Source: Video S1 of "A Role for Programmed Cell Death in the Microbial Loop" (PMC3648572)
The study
The authors grow the single-celled, wall-less green alga Dunaliella salina in very salty artificial seawater, alone or with the archaeon Halobacterium salinarum, under light-dark cycles, and ask how carbon passes between cells. Glycerol, which the alga makes in large amounts as an osmoprotectant, serves as a proxy for dissolved organic matter.

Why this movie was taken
To follow stored material in one living D. salina cell. It is a single-panel timelapse merging brightfield (grey) with red and green fluorescence. Red is chlorophyll autofluorescence (488 nm excitation), marking the chloroplast. Green is quinacrine, a dye the authors use for glycerol-containing secretory vesicles, which lie at the flagellar pole. The text cites the movie when discussing cultures moved from light to darkness, but the treatment of this particular cell is not stated. There are 71 frames of 175 by 175 pixels; frame interval and scale are not given, and no clock or scale bar is visible in the first and last frames.

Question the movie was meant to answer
What happens over time to the quinacrine-stained vesicles and to the cell as a whole?

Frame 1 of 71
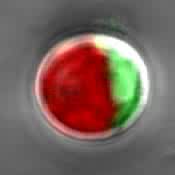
This *Dunaliella salina* cell has no rigid wall, so a plasma membrane and thin surface coat alone contain it, and it balances the salt outside by accumulating glycerol. Other work shows that the alga makes this glycerol from fresh photosynthate and, especially in the dark, from chloroplast starch. Glycerol that escapes can feed heterotrophs such as *Halobacterium*. The movie asks whether vesicle contents stay inside, are released in portions, or are lost when the cell itself fails.

For now the cell is intact and strongly polarised. Chlorophyll autofluorescence fills more than half of it, as expected for the single large cup-shaped chloroplast; a dimmer patch within may be the pyrenoid with its starch. Quinacrine is concentrated in the remaining cytoplasm, which marks the flagellar pole, and it meets the chloroplast along a fairly sharp border. The label merges into one crescent, so individual vesicles cannot be counted. Quinacrine gathers in acidic compartments, so it reports glycerol only indirectly, and later dimming could also mean lost acidity or bleaching.

The smooth, continuous, refractile edge suggests a sealed membrane. The nearly round outline, where swimming cells are usually ovoid, may reflect immobilisation, osmotic swelling or simply an end-on tilt. One frame cannot show whether secretion is under way.

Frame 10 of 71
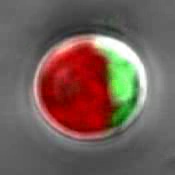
The cell is holding steady: it keeps its volume, its polarity and its stored label. Its diameter has not measurably changed, so water uptake and loss appear balanced. That weighs against ongoing osmotic swelling, though it could have rounded up before filming began. The surface is still smooth and refractile, with no bleb or gap that would suggest the membrane is giving way.

The quinacrine-stained compartment still fills the cytoplasm at the flagellar pole and has not dimmed in any sustained way, so the vesicles probably remain acidic and loaded, and bleaching is slight so far. No stained material is seen leaving, but release of single small vesicles, or of unstained glycerol across the membrane, would go unnoticed here.

The chloroplast keeps its border with this cytoplasm. The dimmer patch inside it persists in the same place, which makes a real structure such as the pyrenoid more likely, while brightness elsewhere in the chloroplast only flickers.

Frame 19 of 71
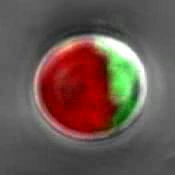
The cell is still in steady state: over this interval it neither swells, shrinks nor leaks. Its outline and smooth refractile edge match the earlier frames, so the membrane remains sealed and the glycerol inside still balances the salt outside.

The quinacrine-stained compartment keeps its extent and brightness at the flagellar pole, and its small mottled variations come and go without any patch lastingly disappearing. The vesicle pool therefore shows no bulk discharge or general loss of acidity, though small releases matched by refilling would look the same.

Chlorophyll autofluorescence looks slightly weaker than before, while the chloroplast's shape and its border with the stained cytoplasm hold. If that decline is real, mild bleaching or a change in how the photosystems dissipate absorbed light is likelier than chloroplast breakdown, but it barely exceeds the flicker. The dim presumed pyrenoid region persists, with a less distinct outline.

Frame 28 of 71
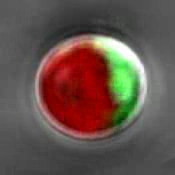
The cell stays sealed, polarised and loaded with stain, but it is shrinking very slowly. Within this interval the change is only about a pixel in diameter, but since the first frame its outline has lost roughly 4% of its area, nearly all on the flagellar side, while the flank backed by the chloroplast stays put. A slow loss of water, perhaps with some solute, would do this; a slow focus drift could mimic part of it. The refractile edge is unbroken, so the membrane is holding.

The quinacrine-stained compartment keeps its shape at the flagellar pole. Its brightest central mass stays as strong as before, which argues against bulk discharge, lost acidity or substantial bleaching of this dye. The thinner stained strip along one flank looks a little dimmer at the end, but it has varied from frame to frame, so this is not yet evidence of release.

Chlorophyll autofluorescence goes on falling slowly and is now about a tenth below its starting level in several parts of the chloroplast. Its shape is unchanged, so mild bleaching or a change in how the photosystems dissipate light is likelier than breakdown. The dim region persists and looks more speckled, perhaps the presumed pyrenoid with its starch.

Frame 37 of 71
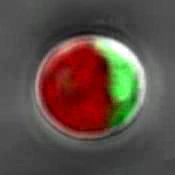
The cell passes the movie's midpoint sealed and fully stained, while its slow shrinkage continues. Its outline has now lost about 6% of its starting area, again mainly on the flagellar side, so water is probably leaving slightly faster than it enters, although the continuous refractile edge shows no breach and no stained material is seen leaving.

The vesicle pool at the flagellar pole holds. Its brightest mass is at least as strong as before, and the thinner strip along the flank, which had looked dimmer, is no fainter now, so that dimming was probably flicker rather than release. Part of the apparent strengthening may come from the transmitted light, which has dimmed and dilutes the stain less. A faint overlap of quinacrine with the chloroplast's edge near the top of the crescent has weakened, but it is too close to the bright rim to count as vesicle loss.

A narrow dark band between chloroplast and stained cytoplasm persists, perhaps cytoplasm without acidic vesicles. Chlorophyll autofluorescence has slipped a little further while the presumed pyrenoid region only fluctuates. Repeated imaging may therefore be bleaching some pigment but has not visibly disrupted the cell, and slow glycerol leakage would remain invisible.

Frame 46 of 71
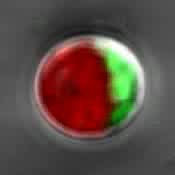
The vesicle pool reaches its strongest staining of the movie in the middle of this interval and then starts to fall back, while the cell stays sealed. Quinacrine signal over the pool is highest around frames 39 to 44, and by frame 46 it is about 15% below that level. Transmitted light is steady here, so the fall is not simply a change of background, but it is only just larger than the usual flicker.

The main stained mass stays bright, which rules out bulk discharge or general loss of acidity. At the end of the interval, the crescent's upper tip looks paler, a small dimmer spot appears within the stained region, and the inner edge of the main mass is less even. A few vesicles may have moved, left focus, lost acidity or released their contents; the fine changes appear mostly in one frame, when image texture also changes, so they could come from video compression. No stained material is seen leaving.

The outline has lost about 7% of its starting area, with the flagellar side still creeping inward under an unbroken refractile edge, which fits slow water loss. The chloroplast keeps its shape and its border with the cytoplasm. Its dim region looks more compact, which is consistent with a pyrenoid but does not show starch being used.

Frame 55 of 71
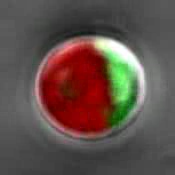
The cell remains sealed, but its quinacrine-stained vesicle pool is losing label. The main mass at the flagellar pole grows duller and more mottled through the middle of the interval, then partly recovers, ending with the pool about a fifth weaker than at the start of the interval while keeping its outline. The partial rebound argues against one irreversible discharge, and vesicles shifting in depth could explain the short swings. The lower overall level fits bleaching, falling vesicle acidity or modest secretion, which this dye cannot separate.

The crescent's upper tip is stained again, so its earlier paleness was probably not vesicle release. No label is seen leaving. The outline, still about 7 to 8% smaller in area than at the start, hardly changes now, and the refractile edge is continuous, so there is no sign of swelling or lysis.

Within the chloroplast, the presumed pyrenoid region now shows a faint, variable quinacrine-channel signal. This could be stained cytoplasm above or below the chloroplast, or weak autofluorescence, and is too faint to indicate that vesicles are moving there.

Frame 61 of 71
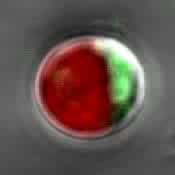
The cell stays sealed, but its stained vesicle pool sits at a reduced level and then loses label abruptly. Up to frame 60 the pool flickers around a level roughly a quarter below that of frames 22 to 30, when the transmitted light was similarly bright; the main mass brightens briefly just before the end, within that flicker. Some label was therefore already lost through bleaching, falling acidity, defocus or release.

Then, within a single frame, total label drops by about 40%: the thin strip along the flank darkens sharply and the crescent's inner edge and upper tip pale, while the main mass keeps much of its signal. A loss this local and sudden fits some vesicles releasing their contents, losing acidity or leaving focus better than uniform bleaching. Image texture is refreshed in the same frame, but earlier refreshes of this kind changed the signal by only about a tenth or less, so a real change is likely. A very faint speck outside the pole is too weak to count as released dye.

The refractile edge is continuous and the outline is, if anything, slightly smaller, so the cell has neither swollen nor burst. The dim chloroplast region only fluctuates and is now less distinct.

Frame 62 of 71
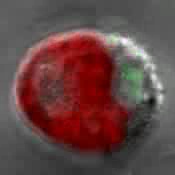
The cell is abruptly failing: within one frame it swells or flattens to roughly a third wider and a fifth taller, and its smooth refractile edge becomes beaded and uneven around the flagellar pole. With no wall to resist expansion, the plasma membrane has probably ruptured or become leaky. Glycerol escaping through it would lower the refractive contrast, fitting the weakened edge and halo, though glycerol itself is not seen. A focus shift alone would not explain this combination of changes.

The quinacrine-stained mass shrinks to a dim patch, and grey cytoplasm replaces most of the crescent. Vesicles have probably burst or lost their acidity, with dilution possibly adding to the dimming; no dye plume appears outside. The chloroplast spreads to about 1.7 times its former projected area and now occupies part of the flank where the thin stained strip lay. It keeps strong chlorophyll autofluorescence, so it outlasts the surface, and its presumed pyrenoid region now looks larger and granular.

The cell did not visibly swell before this step. The marginal label loss one frame earlier was probably an early sign of the collapse.

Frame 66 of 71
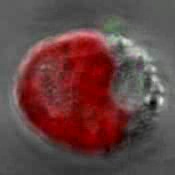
The cell has finished losing its stained vesicle pool and now sits as a burst or leaky remnant. The quinacrine patch that survived the collapse is almost gone one frame later, leaving grey, granular cytoplasm and faint residual strips that never refill. Bleaching could account for slow dimming before the collapse but not for so abrupt a loss; the vesicles probably ruptured or lost their acidity as the plasma membrane failed.

Expansion has stopped, as expected if a breached membrane no longer sustains an osmotic difference. Around the flagellar pole, the surface appears as separate refractile beads, perhaps membrane resealing into small vesicles. They look sharper in the first frames after the collapse, but that may be image quality recovering rather than further breakup.

A small quinacrine-positive spot lies just outside this pole, beside the chloroplast's edge. It brightens, fades and returns stronger. A fainter signal lay in the same place in the first frames, long before the collapse, so a stained particle or structure already there is at least as likely as expelled material, and it holds far less label than was lost.

The chloroplast keeps its shape and chlorophyll autofluorescence, so pigment is retained, though this does not show that photosynthesis continues.

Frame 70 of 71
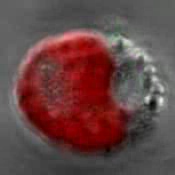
The burst cell has settled into an inert remnant: it neither reseals into a smooth cell nor expands further, and its vesicle pool does not recover. The refractile beads around the flagellar pole keep the same positions, so they are probably membrane fragments or vesicles still anchored to the remnant or the glass, since free ones would be expected to drift.

The last noticeable quinacrine signal, the spot just outside that pole, fades over these frames to a faint trace, weaker than the signal seen there when filming began. Expelled stained material losing its acidity or dispersing would do this, but so would a particle that was there all along and is leaving focus.

The chloroplast keeps its shape and chlorophyll autofluorescence, with only small flicker in its granular region, so pigment loss lags well behind membrane failure.

Overall, this cell kept most of its vesicle stain for about sixty frames, with a moderate dimming over the last fifteen or so, and lost the rest as it collapsed. That fits release of stored material mainly by lysis, but some earlier secretion or leakage is possible, glycerol itself was never seen, and one cell cannot show that darkness was the cause.

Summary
*Dunaliella salina* has no rigid wall, so its plasma membrane and internal glycerol must balance the salt outside. Frame interval is unknown, so times are frame numbers. From frames 1 to about 60 the cell stayed sealed and polarised, with a chlorophyll-rich chloroplast filling most of it and quinacrine concentrated at the flagellar pole. It was not fully steady: it shrank slowly on the flagellar side, losing 4 to 5% of its diameter and about 9% of its outlined area, and chlorophyll autofluorescence slid by about 15 to 20%. Quinacrine staining was strongest around frames 39 to 44, then fell; by frames 55 to 60 it was roughly a quarter below its level at frames 22 to 30.

At frame 61 the margins of the stained pool paled and total label dropped by about 40%. At frame 62 the cell became roughly a third wider and a fifth taller, its flagellar surface beaded, and nearly all remaining quinacrine signal disappeared. The last patch was nearly gone one frame later. Through frame 70 the stain did not return and the surface did not become smooth again, while the chloroplast, spread over about 1.7 times its former area, kept its chlorophyll autofluorescence. The plasma membrane probably ruptured, allowing stored solutes to escape.

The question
The movie answers this partly. It clearly shows that most of the quinacrine-stained pool persists for about 60 frames and is then lost as the whole cell collapses (frames 61–63), leaving a remnant with a lasting chloroplast (frames 66–70). A moderate dimming precedes the collapse; it could be bleaching, lost acidity, defocus or limited release.

It does not show where the contents went. No dye plume appears, and a faint spot outside the flagellar pole was already present in the first frames. Glycerol is not measured directly, and quinacrine also dims when compartments lose acidity. Lysis is the best reading, but its cause remains open: darkness, salt change, dye toxicity or illumination could each contribute, and this is one cell.

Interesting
1. The cell shrinks on its flagellar side and never swells before it collapses (frames 1–61). It may be losing water or glycerol, perhaps as evaporation raises salinity. In the paper's other movie, by contrast, two algae that I measured grew clearly larger and dimmer over the last frames before turning into granular remnants, so this cell may have failed by another route, or swelled between frames. I am fairly confident of the shrinkage, since the fluorescent area shows it too, but not of its cause; focus drift could add to it. Three-dimensional volume imaging in a sealed, constant-salinity chamber would test it.

2. A rounded grey body sits in the chloroplast's concavity after collapse, roughly where quinacrine had been brightest, and the last stain at frame 62 overlaps it. It could be the nucleus, and because quinacrine also binds DNA (PMC9134496), some signal may not have been vesicular. My confidence is low to moderate. A spectrally distinct DNA dye, a vesicle marker and agents that dissipate acidity would separate these sources.

3. Beading is strongest at the flagellar pole, while the surface over the chloroplast stays comparatively smooth (frames 62–70). Membrane there may be weaker, or the chloroplast may support the rest. I am fairly sure of the asymmetry but not its cause. Fast imaging of a membrane dye and an impermeant dye during controlled hypo-osmotic shock could locate the first breach.

